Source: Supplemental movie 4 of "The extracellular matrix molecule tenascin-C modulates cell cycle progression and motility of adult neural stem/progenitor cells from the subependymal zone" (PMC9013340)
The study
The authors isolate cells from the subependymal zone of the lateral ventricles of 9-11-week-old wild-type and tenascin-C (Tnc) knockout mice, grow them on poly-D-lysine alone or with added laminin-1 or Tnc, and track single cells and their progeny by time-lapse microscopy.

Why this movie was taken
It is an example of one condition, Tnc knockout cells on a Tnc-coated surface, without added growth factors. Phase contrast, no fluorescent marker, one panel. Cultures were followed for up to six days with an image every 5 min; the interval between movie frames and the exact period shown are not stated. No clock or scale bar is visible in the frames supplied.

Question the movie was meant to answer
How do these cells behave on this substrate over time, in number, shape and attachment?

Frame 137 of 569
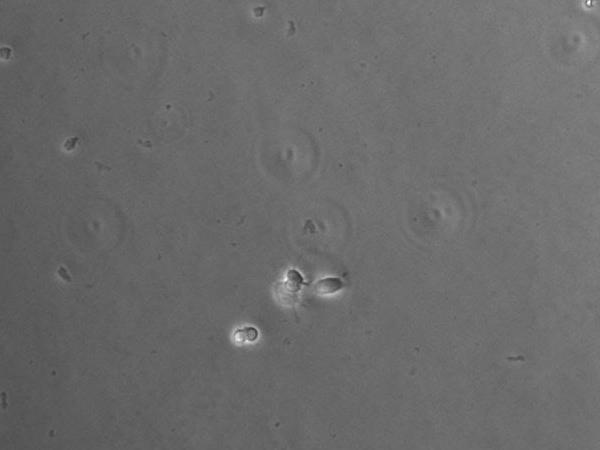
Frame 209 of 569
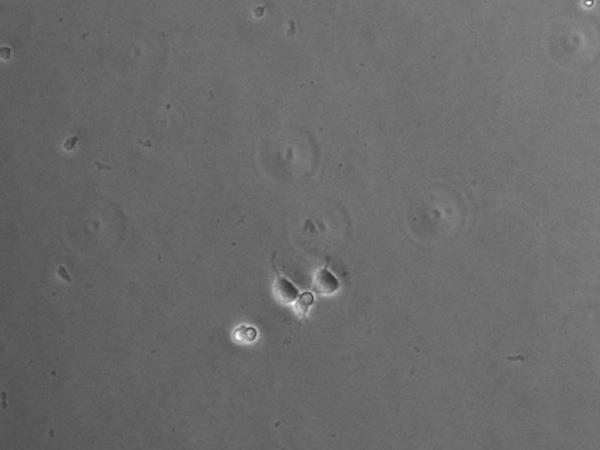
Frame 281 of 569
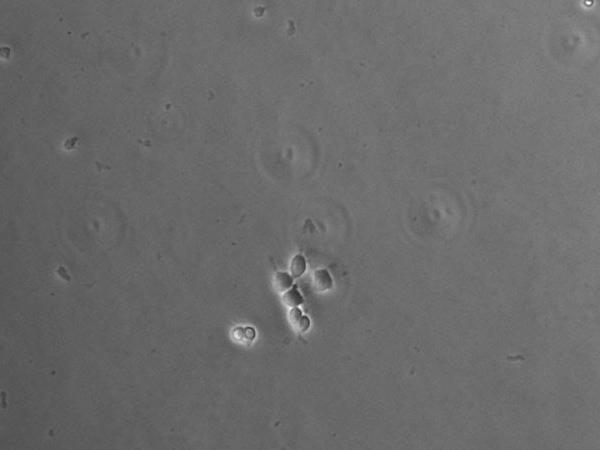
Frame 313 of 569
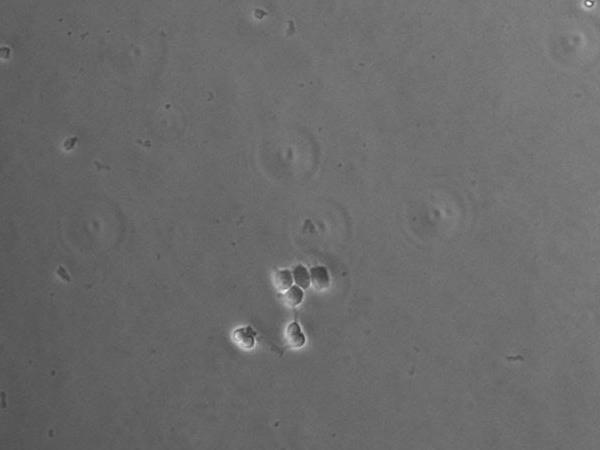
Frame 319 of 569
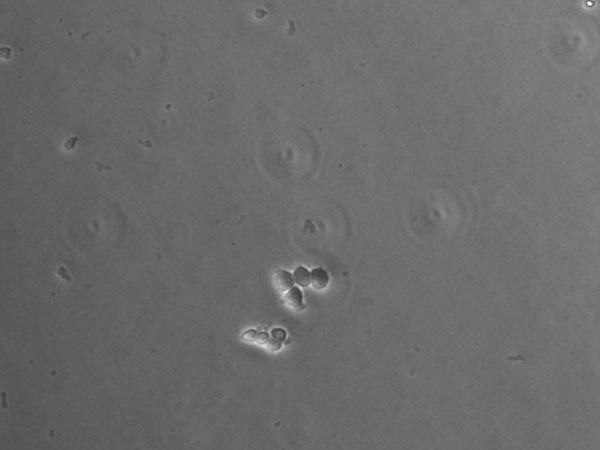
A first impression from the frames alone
After one generation at nearly founder size, the lineage's cells shrink with each division while the cycle barely lengthens. The two daughters at frames 209-244 look almost as large as the founder at frame 98. The four cells at frames 374-391 are clearly smaller, and the eight at frames 455-559 are smaller again, approaching the small non-dividing cells. The summed footprint appears to grow little after the second round, yet division intervals stay near 146-162 frames. Cells that must reach a fixed size before dividing would slow down instead. Growth and cycle timing may therefore uncouple as amplifying progenitors move toward a neuroblast-like state. Cells rising off a weakly adhesive surface, or limited nutrients, could also reduce the footprint. The sizes are judged by eye, and projected area is not volume.

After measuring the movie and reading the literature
Stem-cell descendants divide smaller than their founder
In four filmed families of adult mouse brain stem cells (one with a less certain founder measurement), the descendants seen at the third round of division were smaller when they rounded up to divide than the single cell that started the family.

Dry mass, height and cell identity cannot be tested in this movie, so the proposed uncoupling of growth from cycle timing remains untested. What can be tested is whether cells are smaller when they round up to divide.

The lineage starts with one large, process-bearing cell and gives two, four and then eight cells. Projected area misleads because the cells spread and retract, so I measured rounded mitotic cells. In the main movie the founder is 22.5 px across at frame 104, its daughters about 20.3 px at 248-253, and the one clean granddaughter about 17.7 px at 402-404. As spheres that is 1, 0.73 and 0.49 of the founder's volume. The daughters are therefore not founder-sized at division. Intervals are 145-149 and then about 147-161 frames. No fourth division appears by the last frame, too early to call an exit.

Across four lineages, 8 of 8 second-division cells and 15 of 15 measured third-division cells are smaller than their founder. The fall continues at the second step in three of four; in the knockout poly-lysine movie it does not. That movie's cycles also lengthen, to about 158-212 frames, and its eight cells then stay undivided for more than 260 frames. Weak points: the laminin founder's fit ranged from 17.5 to 23.5 px; frame-to-frame repeat is up to 1.5 px; and an earlier ellipse fit, rejected because it locked on an inner crescent, showed no fall in the main movie.

The best reading is that a large stem-like founder feeds a few amplifying divisions with less than doubling of volume, ending near progenitor size. Relaxation of an oversized founder to a set size explains this equally well, and better fits the lineage that levels off. Cytokine-free medium may add to it. One lineage per condition shows the fall on poly-lysine, laminin and tenascin, so an effect specific to tenascin is unlikely but not excluded.

The source paper reports that late-dividing founders are nearly twice as large as early ones and gives cycle lengths by generation. In the parts I read I found no size by generation; Figures 3, 5 and 6 were read by caption and text only. The nearest outside result opened is size-reducing division in fly histoblasts. The stem-to-neuroblast sequence in this culture is established, and Costa et al. 2011 could not be opened. This is a modest new case of a familiar pattern.

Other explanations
1) Only height/attachment changes, volume constant: against - rounded cells also get smaller, including isolated ones in other3 and other2. Height was not imaged and a rounded cell need not be a perfect sphere. 0.12.
2) Nutrient or growth-factor limitation in cytokine-free medium: the Methods give the same medium for all cultures, so untested. As a contributor 0.35.
3) Size homeostasis: an oversized founder relaxes to a set mitotic size. Third-division cells lie near 17.5-20 px in most cases, and other2 levelling off after one step favours this. As the main mechanism 0.45.
4) Effect specific to Tnc or its loss: against - seen also on PDL and laminin and in the presumed WT movie, but one lineage per condition. 0.05.
5) Measurement artefact (shading, crowding, halo): two of three main third-division values are crowded, and two alternative fits failed; isolated cells agree. 0.12.

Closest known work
PMC9013340 (source, opened): large late founders, near-constant cycle by generation; no size by generation found.
Nearest outside paper opened: PMC2672598 (passages), Drosophila histoblasts - growth without division, then fast divisions with progressive size reduction, then growth-coupled divisions. Same pattern; differs in species, tissue, G1-less ~2.5 h cycles and in vivo setting. What is left as new is only a measured fall in mitotic size within single adult mouse SEZ lineages.
PMC4779908 (opened, passages): review of live imaging in the same kind of culture; slow astroglia -> fast astroglia -> transit amplifiers -> neuroblasts; no generation-by-generation size in the passages read.
PMC10854430 (abstract only): zebrafish adult NSC apical area predicts fate; a self-renewing daughter regains mother's size.
Costa et al. 2011, the likeliest place for earlier size data, was not found in the search and not opened.

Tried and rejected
Interphase footprint (dominated by spreading). Polar contour and full-ellipse fit: locked on the internal bright crescent in many frames, shown by overlays; replaced by clean-arc circles. At face value a check shows no fall in main. Oval or touching cells (other2 223, 225, 403, 433C; main bottom and left cells) treated as unreliable or probably low. Main and other3 have the same frame count but are different fields. Fourth division in main: none seen. Other1 becomes an unreadable sphere after ~600. Not run: segmentation of all eight late cells, small-founder control lineage, opening of Figs 3, 5, 6 (budget spent).

